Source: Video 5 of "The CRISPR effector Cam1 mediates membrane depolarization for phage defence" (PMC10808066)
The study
The authors place a type III-A CRISPR system with Cam1 from Nitrosococcus halophilus on a plasmid (pCRISPR) in Staphylococcus aureus RN4220, and test what Cam1 does to cells and to phage infection, with or without the nuclease activity of Cas10.

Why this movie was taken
By its caption, it is the control without a targeting spacer (Δspc), so CRISPR cannot recognise the phage. The main text instead cites Video 5 for cells with Cam1, nuclease-dead Cas10 and spacer spc14, so the strain is not fully certain. Cells sit in a CellASIC ONIX microfluidic plate. Phage ΦNM1γ6-GFP, about 10^7 PFU per µl, was flowed in for 15 min, then medium without phage. Grey is phase contrast; green is GFP, carried by the phage and expressed early in infection. One panel, 100× objective, one frame every 2 min; printed clock 0 to 720 min. Whether 0 is the moment of phage addition is not stated. No scale bar.

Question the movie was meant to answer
What happens over time to individual cells of this strain after exposure to the phage?

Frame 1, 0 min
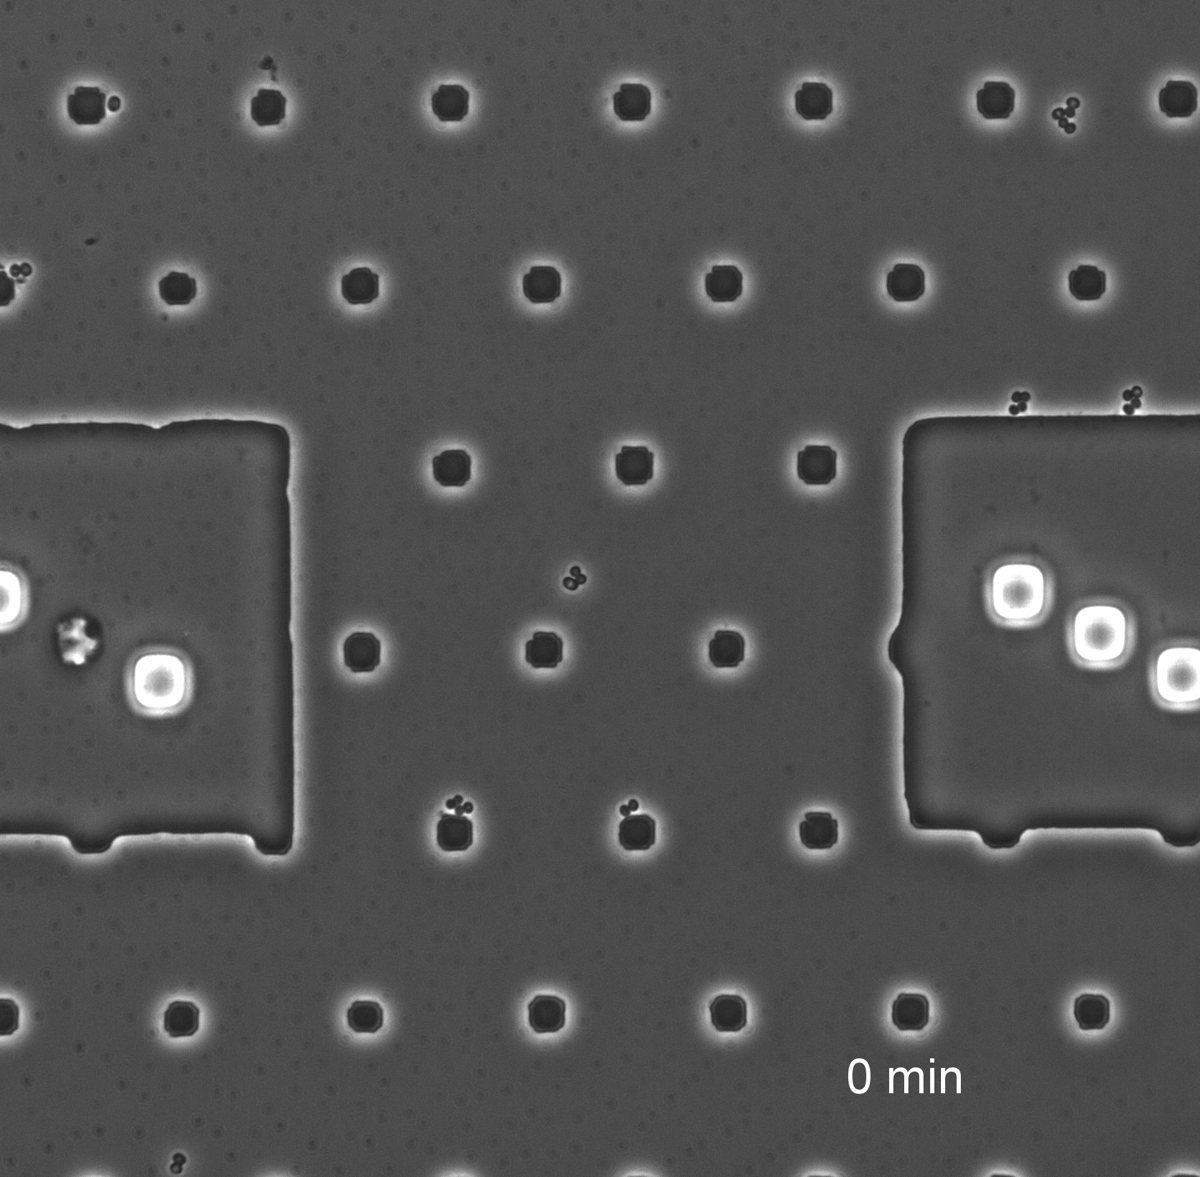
The system is a handful of *Staphylococcus aureus* cells about to be exposed to a lytic phage, each cell carrying a plasmid-borne type III-A CRISPR system with the membrane protein Cam1. In other work, ΦNM1-family phages bind wall teichoic acid and inject DNA; early genes are then transcribed, virions assemble, and holin and endolysin burst the host. GFP from the phage genome therefore reports that DNA has entered and early expression has begun, not that the cell is doomed. In a targeting strain, the Cas10 complex recognises phage transcripts through its guide RNA and makes cyclic oligoadenylates; cyclic tetra-adenylate activates Cam1, which depolarises the membrane (PMC12642688). Without a matching spacer (Δspc), that alarm should stay silent and infection should run to lysis. With spc14 and nuclease-dead Cas10, any protection would have to come from Cam1, so outcomes must be read with the strain in doubt.

Now the cells look intact and uninfected: they are compact, phase-dark cocci with no detectable GFP. Companion movies of this series label plain medium until 60 min and phage from 60 to 74 min, so zero is probably an hour before phage arrives. The cells sit singly or in groups of up to about six, lodged beside the chamber's posts and walls or in the open. Such groups are expected because staphylococci divide in successive, roughly perpendicular planes and sisters stay attached. Growth cannot be judged from one frame.

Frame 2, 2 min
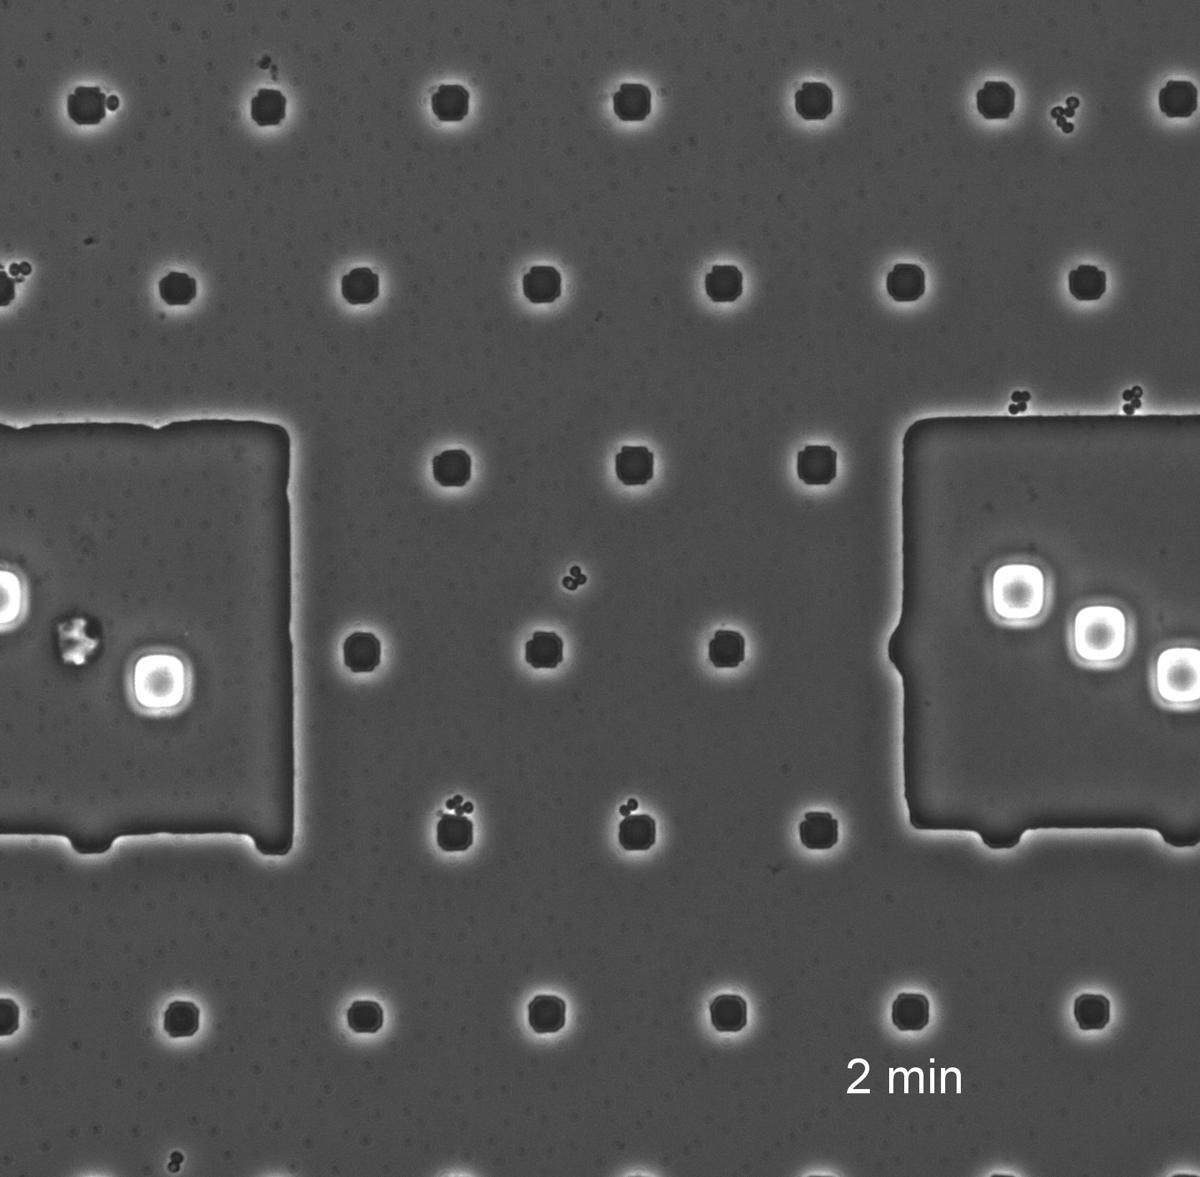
The cells show no visible response over these two minutes: every group keeps its number of cocci, all stay compact and phase-dark, and none shows GFP or lyses. *S. aureus* in rich medium typically needs about 25 to 30 min to double, so little growth would show in so short a time.

Nor is a phage response due yet. Companion movies of this series label phage in the medium only from 60 to 74 min, so these cells are probably still growing in plain medium. The intact envelopes show a healthy starting population, and they also show that carrying the Cam1 plasmid does not by itself break cells open. They say nothing about immunity or susceptibility, and they do not help decide which strain this is.

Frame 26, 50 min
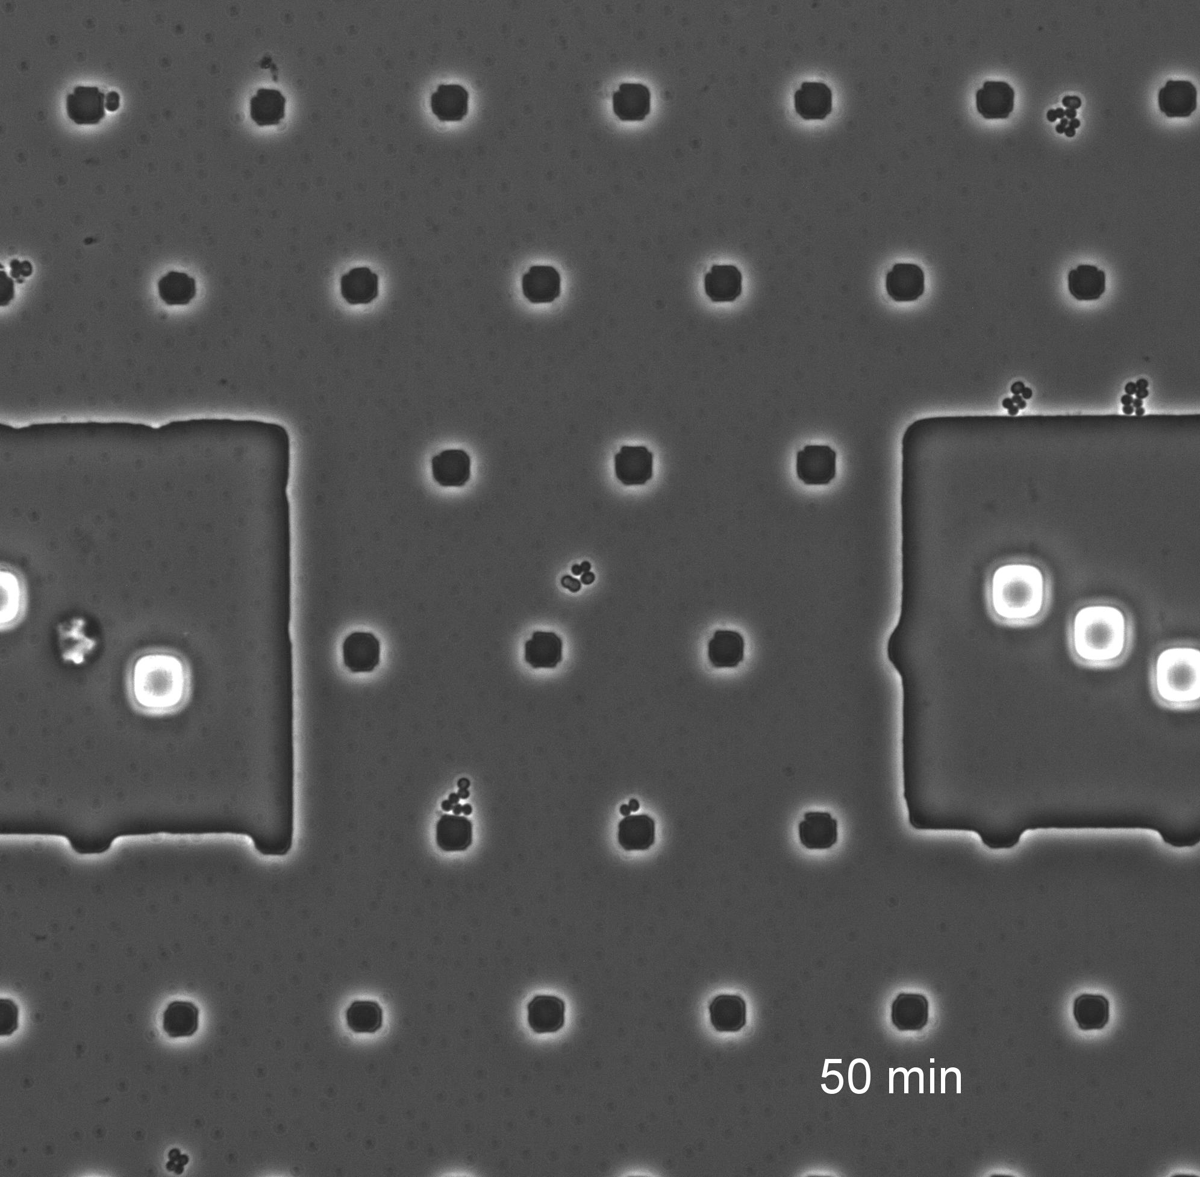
The cells are growing and dividing, so most are metabolically active and show no sign of an infection that has taken over the host. The open-field cluster goes from about three or four cocci to about six, one of them elongated and probably close to splitting. The groups along the wall, near the top posts and at the bottom-left edge also gain cells, while the pair on one lower post barely changes. Most groups double at best in 48 min, slower than typical rich-medium growth. Recovery from loading or the plasmid's burden could explain this.

Between 18 and 26 min, the cocci on the neighbouring post rearrange from a compact cap into an upright column. *S. aureus* daughters are known to pop apart within milliseconds after septation (PMC4999543), which could drive this, although flow could also shift them.

No cell shows GFP or lyses. Companion movies of this series label phage in the medium only from 60 to 74 min, so these cells have probably not met phage yet. This interval is best read as the growth baseline before infection, and it demonstrates nothing about immunity.

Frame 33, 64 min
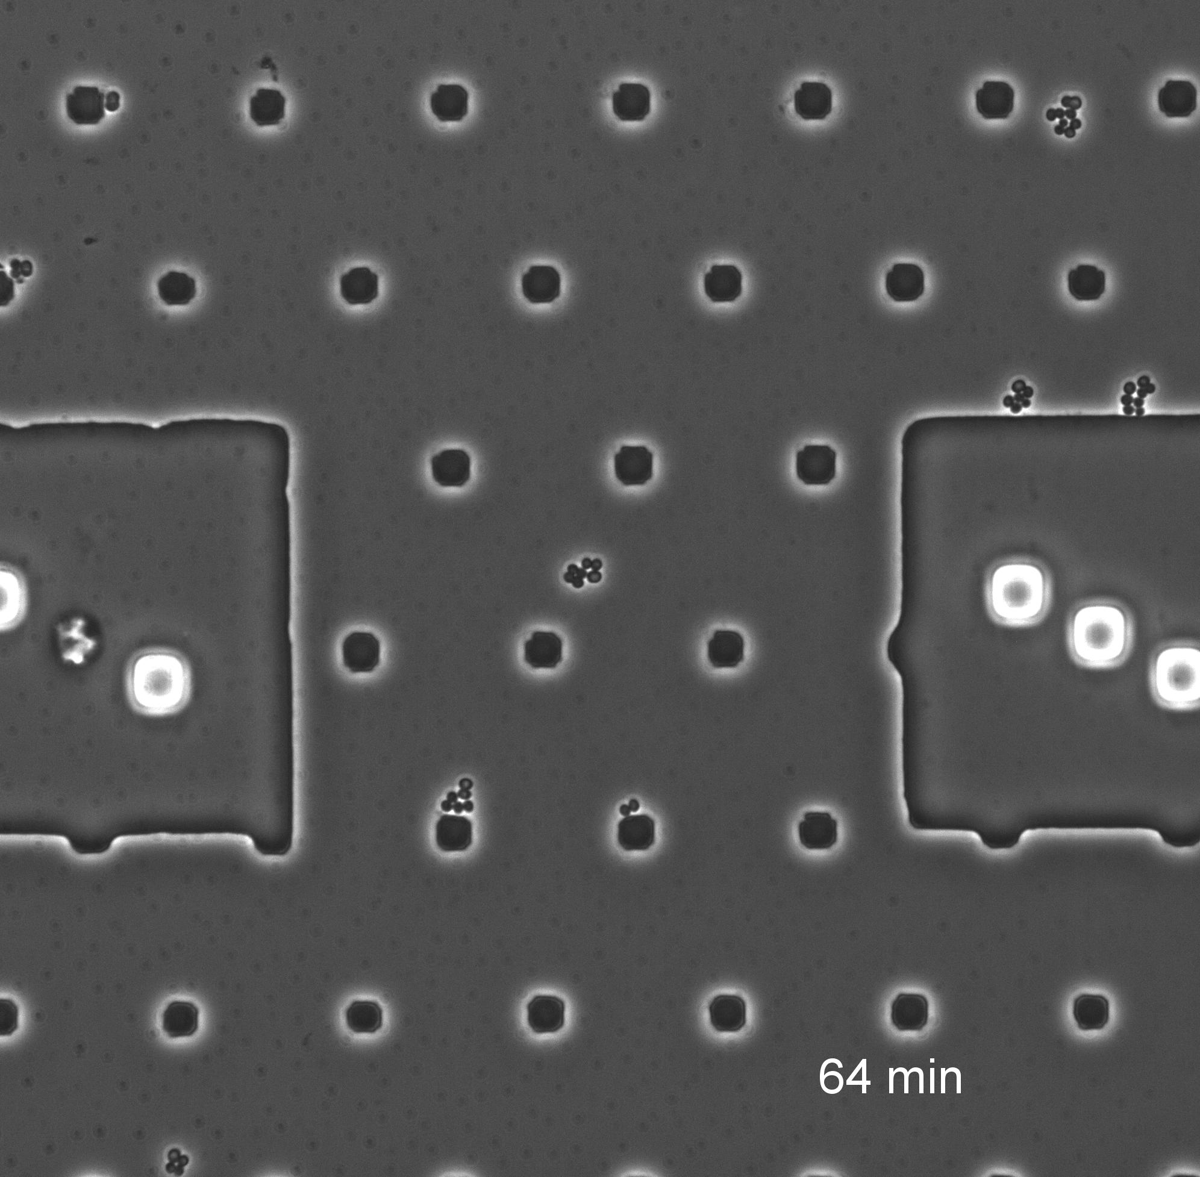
The cells are still putting their resources into growth and division rather than phage production. In the open-field cluster, the elongated cell noted at 50 min has resolved into separate cocci, and the group now holds about seven or eight. The cluster rearranges mostly between 52 and 56 min, then changes little. That timing fits the rapid separation of daughters known in *S. aureus*: a septum forms first, then the outer wall joining the daughters gives way. Here the cell boundaries are too coarse to show the split itself, and flow could have helped to turn the group.

The wall groups loosen slightly, while the two cocci on the lower post and the septating coccus at the upper left barely change, so growth remains uneven between lineages.

No cell shows GFP or lyses. If the flow schedule matches the companion movies, phage has only been present since 60 min, too short for GFP to appear. Continued division therefore describes cells at the very start of exposure and says nothing about whether Cam1 can be triggered.

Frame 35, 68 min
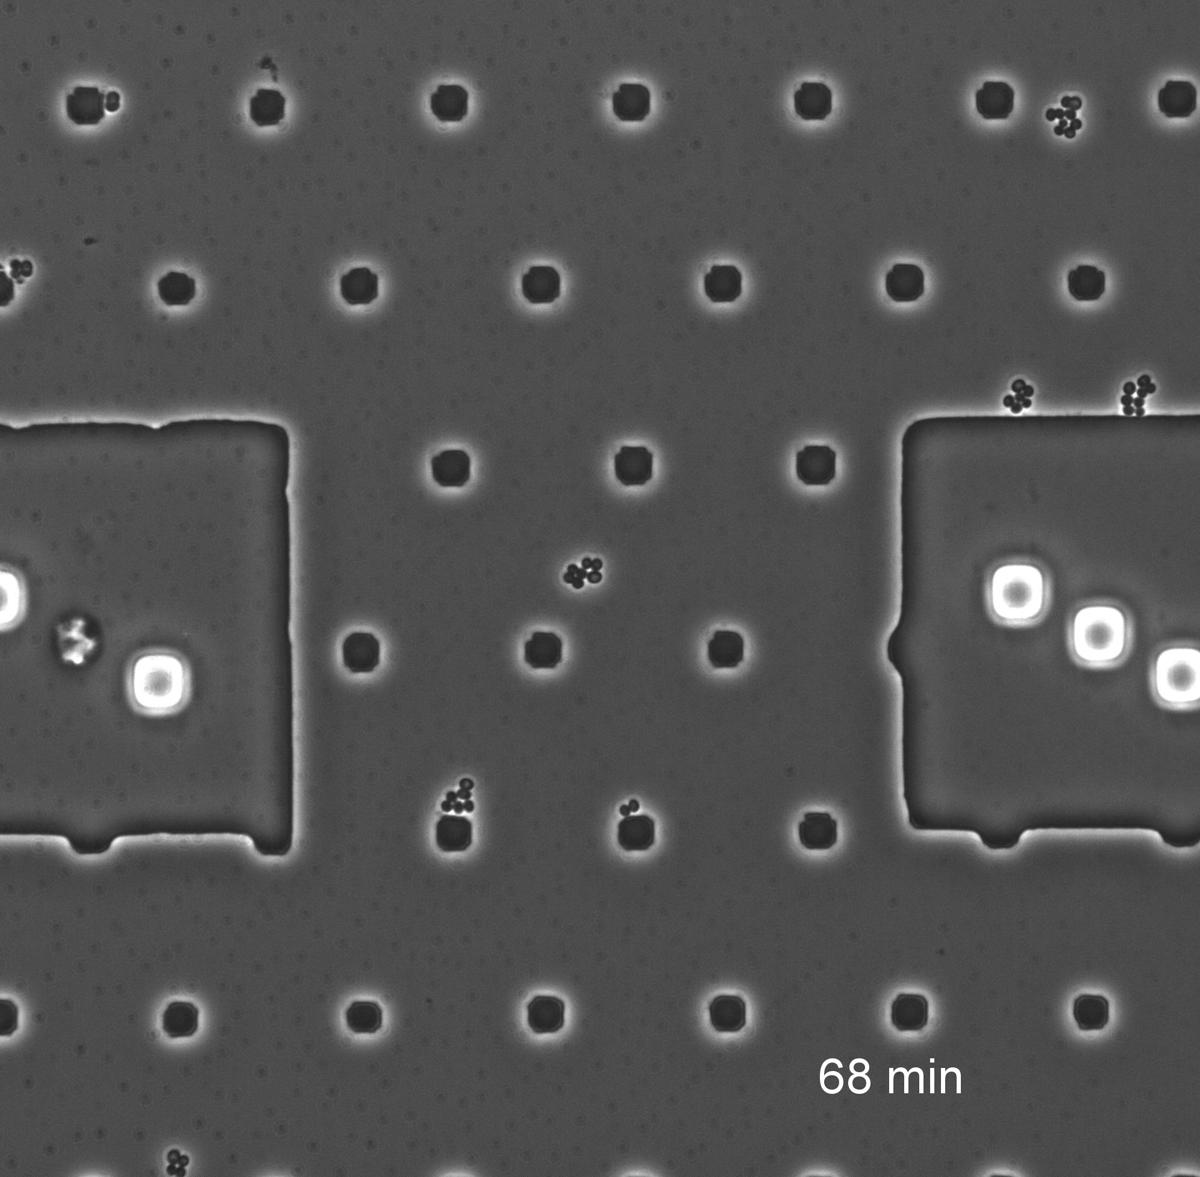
The cells did not visibly change between 64 and 68 min: each group keeps its arrangement and roughly its number of cocci, all stay phase-dark and intact, and none shows GFP. Four minutes is a small part of a division cycle, so this pause does not indicate arrest. In other work, *S. aureus* spends much of its cycle enlarging slightly and building the septum inside a nearly round cell, and only the final separation of daughters changes its outline abruptly. The open-field cluster, which rearranged at 52 to 56 min, is probably between such separations.

The continued absence of GFP means no cell has reached detectable phage gene expression. It still cannot distinguish cells that phage has not entered from cells in which expression is too early or too weak to see, so neither CRISPR immunity nor Cam1 activity can be inferred.

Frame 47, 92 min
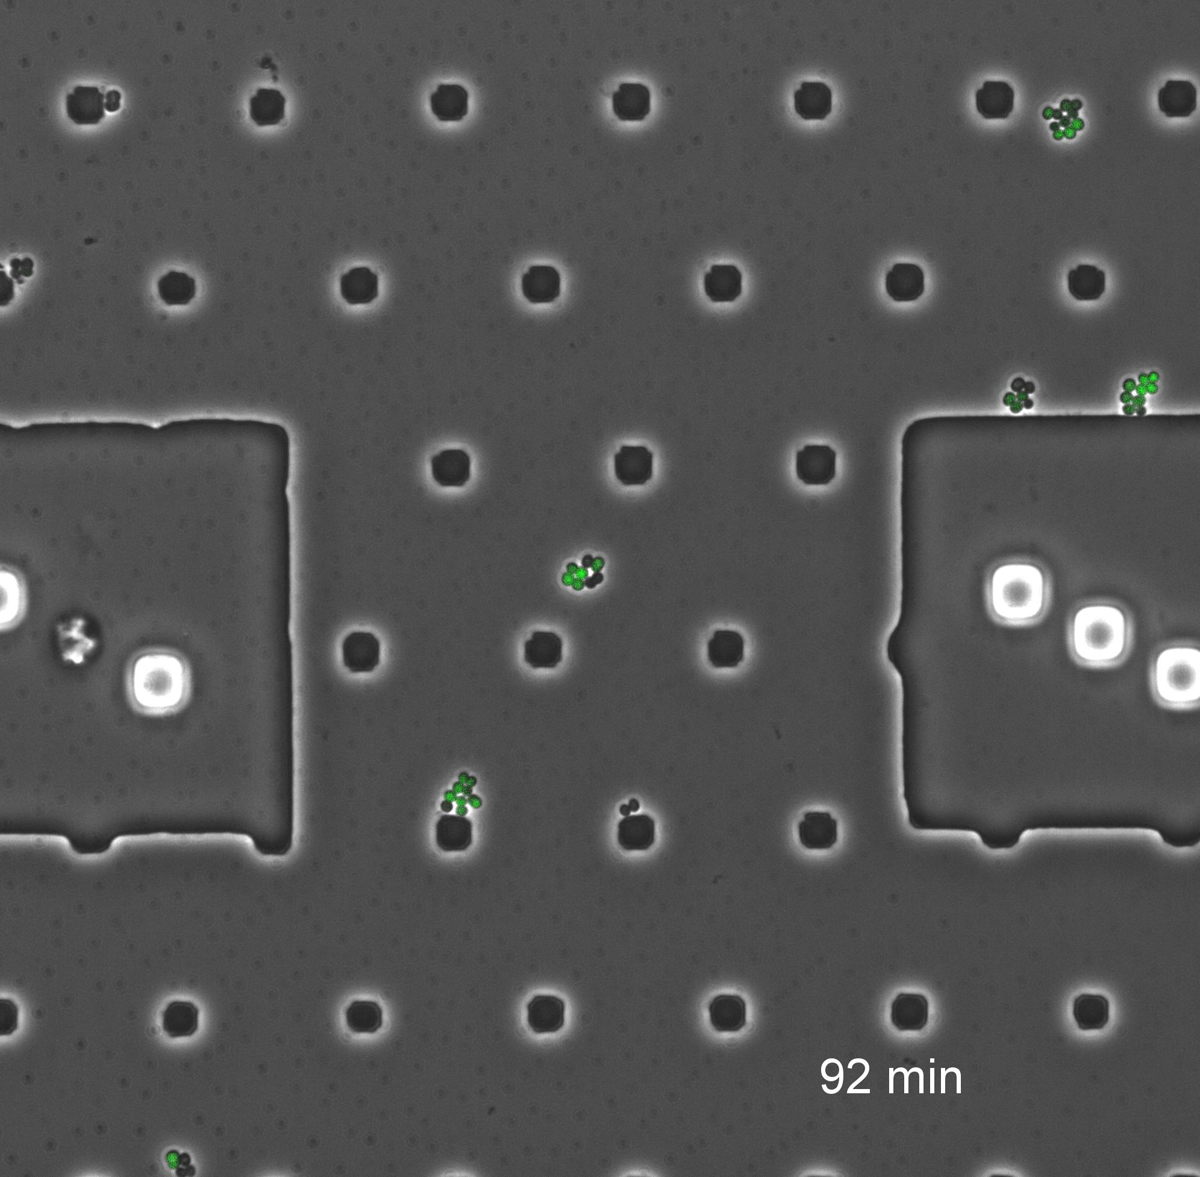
Phage has entered many of the cells and is now using their transcription and translation machinery. The hosts first keep dividing: between 70 and 78 min the post-column group separates several daughters. GFP is first faintly detectable at 80 to 82 min in the open-field and right-hand wall groups, follows by 84 to 86 min in the post-column, top-right, bottom-left and left wall groups, then brightens steadily to 92 min. Such near-synchrony among separated groups fits a shared phage pulse. Companion movies label phage from 60 to 74 min and light up at the same time as this one, so expression probably follows first exposure by about 20 min. Bright and dark cocci sit side by side, probably because they adsorbed phage at different times or in different numbers.

The upper-left doublet and lower-post pair stay dark, while one left-edge coccus becomes just detectable at 92 min. These cells may be too inactive to support phage expression, or may have escaped infection so far.

No cell has visibly lysed. Early expression fits Δspc, but also spc14 with nuclease-dead Cas10, because type III systems sense phage transcripts and Cam1 would act after transcription begins.

